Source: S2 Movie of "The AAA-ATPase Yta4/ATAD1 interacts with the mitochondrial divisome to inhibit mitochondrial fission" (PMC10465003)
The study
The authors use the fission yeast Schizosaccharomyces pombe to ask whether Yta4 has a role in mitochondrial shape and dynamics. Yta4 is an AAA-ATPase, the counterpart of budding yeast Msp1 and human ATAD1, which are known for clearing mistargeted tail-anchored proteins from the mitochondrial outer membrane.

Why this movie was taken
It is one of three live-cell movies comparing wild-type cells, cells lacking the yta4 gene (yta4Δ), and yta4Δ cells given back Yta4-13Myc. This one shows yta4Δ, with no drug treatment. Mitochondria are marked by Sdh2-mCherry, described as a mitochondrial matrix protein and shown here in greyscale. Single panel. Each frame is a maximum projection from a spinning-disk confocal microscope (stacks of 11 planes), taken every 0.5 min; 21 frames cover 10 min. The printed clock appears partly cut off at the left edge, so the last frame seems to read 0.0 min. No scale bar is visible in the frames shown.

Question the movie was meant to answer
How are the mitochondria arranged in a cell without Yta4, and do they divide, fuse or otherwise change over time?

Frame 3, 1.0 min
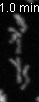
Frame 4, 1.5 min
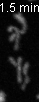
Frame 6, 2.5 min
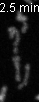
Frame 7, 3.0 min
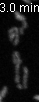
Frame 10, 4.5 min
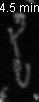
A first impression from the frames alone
The mid-cell gap returns at nearly the same cell position while the mitochondria forming it change. Seen: the gap opens at 1.0 min, closes at 4.5-5.0 min, reopens at 5.5 min, closes at 7.0 min and reopens by 7.5 min. Each time it lies close to the middle of the array, drifting by only about one or two tubule widths by eye. The pieces on its two sides change: segments appear to pass from one half to the other, and the lower side ends as two parallel strands. Inference: the site of interruption may be set by the cell rather than by a fixed point on a mitochondrion, for example by the nucleus, an ER contact, or the place where microtubule bundles overlap or end. The notes treat the reopenings as new cuts at new places on the tubule; in cell coordinates they look like one recurring site. Dnm1 scission and simple parting of touching ends are both compatible.

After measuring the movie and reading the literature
A mid-cell gap in mitochondria repeatedly reopens
In one yeast cell lacking Yta4, the thin mitochondrial strand crossing the middle of the cell opened into a gap several times in ten minutes, each time within about one micrometre of the middle; 4 of 9 other cells scored, one of them wild type, also had a lasting mid-cell gap, but this may only be because mitochondria are thinnest there.

What cannot be settled comes first: these movies carry only a mitochondrial label, so whether the cell fixes the site cannot be tested directly, and the indirect test is not robust.

Fission yeast is a rod with a central nucleus and mitochondria lying along it. In this cell, which lacks Yta4, upper and lower mitochondria meet through a thin strand. The signal there falls to near background in frames 3-5, 7-9, 12-14 and 16-21. The number of central episodes is 4, 4 or 3 at three cut-offs: the closure at frames 10-11 is firm, frames 6 and 15 are partial. Gap centres span 7 px, about 1 um, half-way along the array. By eye, a short strand belongs first to one half, then the other; intensity totals could not confirm this. Off-centre gaps also appear late in this cell.

A lasting central gap occurs in 4 of 9 other cells scored: one wild-type cell in S4, two yta4-deleted cells in S6, and a drug-treated yta4-deleted cell in S7. None appears in S1 or S3. Including S2, that is 1 of 4 wild-type and 4 of 5 yta4-deleted cells, too few for a claim about genotype. More than one central episode in a cell is seen in 2 of 10 cells at the middle cut-off.

The simplest account is geometry. Single-strand stretches, where one break makes a complete gap, are concentrated at mid-cell. Allowing for that, 9 of 11 episodes are central against 5.8 expected (p about 0.046) at two cut-offs, but 10 of 17 against 9.3 (p=0.47) at the third, and several episodes come from the same cell. Within S2, three openings this close happen by chance 8-26% of the time on a 15-28 px bridge, but 3% on a 46 px one. In yta4-deleted cells strand tips are denser at the middle; in wild type they are not. So a residual mid-cell preference is possible, not shown.

The paper shows this cell in Fig 1F and marks one mid-cell fission and one fusion. It reports raised frequencies and Dnm1 dependence (Figs 1G, 3), which makes true fission plausible, but this cell has no Dnm1 marker. I found no analysis of position. Reused ER-linked fission/fusion sites are stated for human cells; in fission yeast, microtubules from the perinuclear region hold mitochondria and limit fission.

I keep the observation as real in this cell, and leave the cell-set site untested. Cells with outline, nuclear, ER, tubulin and Dnm1 labels, scored as breaks per unit of strand, would decide it.

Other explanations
1) A site set by the cell (ER contact, nucleus, microtubule overlap) where successive strands are cut and rejoined: about 20%. For: a residual central excess at two of three cut-offs. Against: excess vanishes at the third (10 of 17 vs 9.3), and off-centre gaps occur in S2 and S7. In Fig 3D the few circled Dnm1-associated fission sites do not all sit at mid-strip by eye (FCCP, very few events).
2) The same two ends parting and touching: about 15%. For: frame 15 is a weak closure (0.51), frames 14 and 16 have similar ends, seams visible in frames 6, 10 and 15. Against: frame 11 is continuous at 0.80 and, by eye, its seam at y about 58-65 is not where the gap reopens (50-54).
3) Depth folding or 0.5 min sampling explaining apparent pass-over of strands: about 4% as the whole account; cannot be excluded for single events.
4) Drift, bleaching, display artefact: about 1%.
5) Division septum: unlikely; not seen in the start-frame DIC and the halves rejoin; no later DIC.

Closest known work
Nearest, opened: PMC9725753 (human cells). It states that cycles of fission and fusion occur at the same location or hot spots dictated by the ER, citing Abrisch et al. 2020 (not opened). Same: reused fission/fusion place. Different: ER-mitochondria nodes with markers, not a position along a yeast cell. Left as new: only the unproven suggestion that in fission yeast the place is fixed in cell coordinates.
Opened: PMC10112971 (S. pombe): microtubule bundles from the perinuclear region centre the nucleus; mitochondria are bound to them and fragment when detached (citing Mehta et al. 2019, not opened). No mid-cell gap in the passages read.
Opened: PMC9409391: review, microtubule attachment blocks Dnm1 fission.
Opened: PMC4457142: passive microtubule-based distribution; a legend notes wild-type mitochondria did not localise to the cell centre (actomyosin-ring experiment).
Opened: PMC7822926: ERMES in fission yeast; no cell position in the passages read.
Source PMC10465003: opened.

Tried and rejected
Intensity bookkeeping to prove strand transfer: failed, noise equals effect. Fixed site from S2 alone: not established; depends on assumed bridge length. Pooled central excess over single-strand share: 9 of 11 vs 5.8 at two cut-offs, 10 of 17 vs 9.3 at the third; episodes not independent. Yta4-specific reading: not supported, as wild type also does it (1 of 4 cells). My earlier statement that reopening occurs only in S2 was wrong: S7 has two central episodes. Axis ends were set by hand from mitochondrial arrays, not cell outlines, and only one S7 cell was scored.

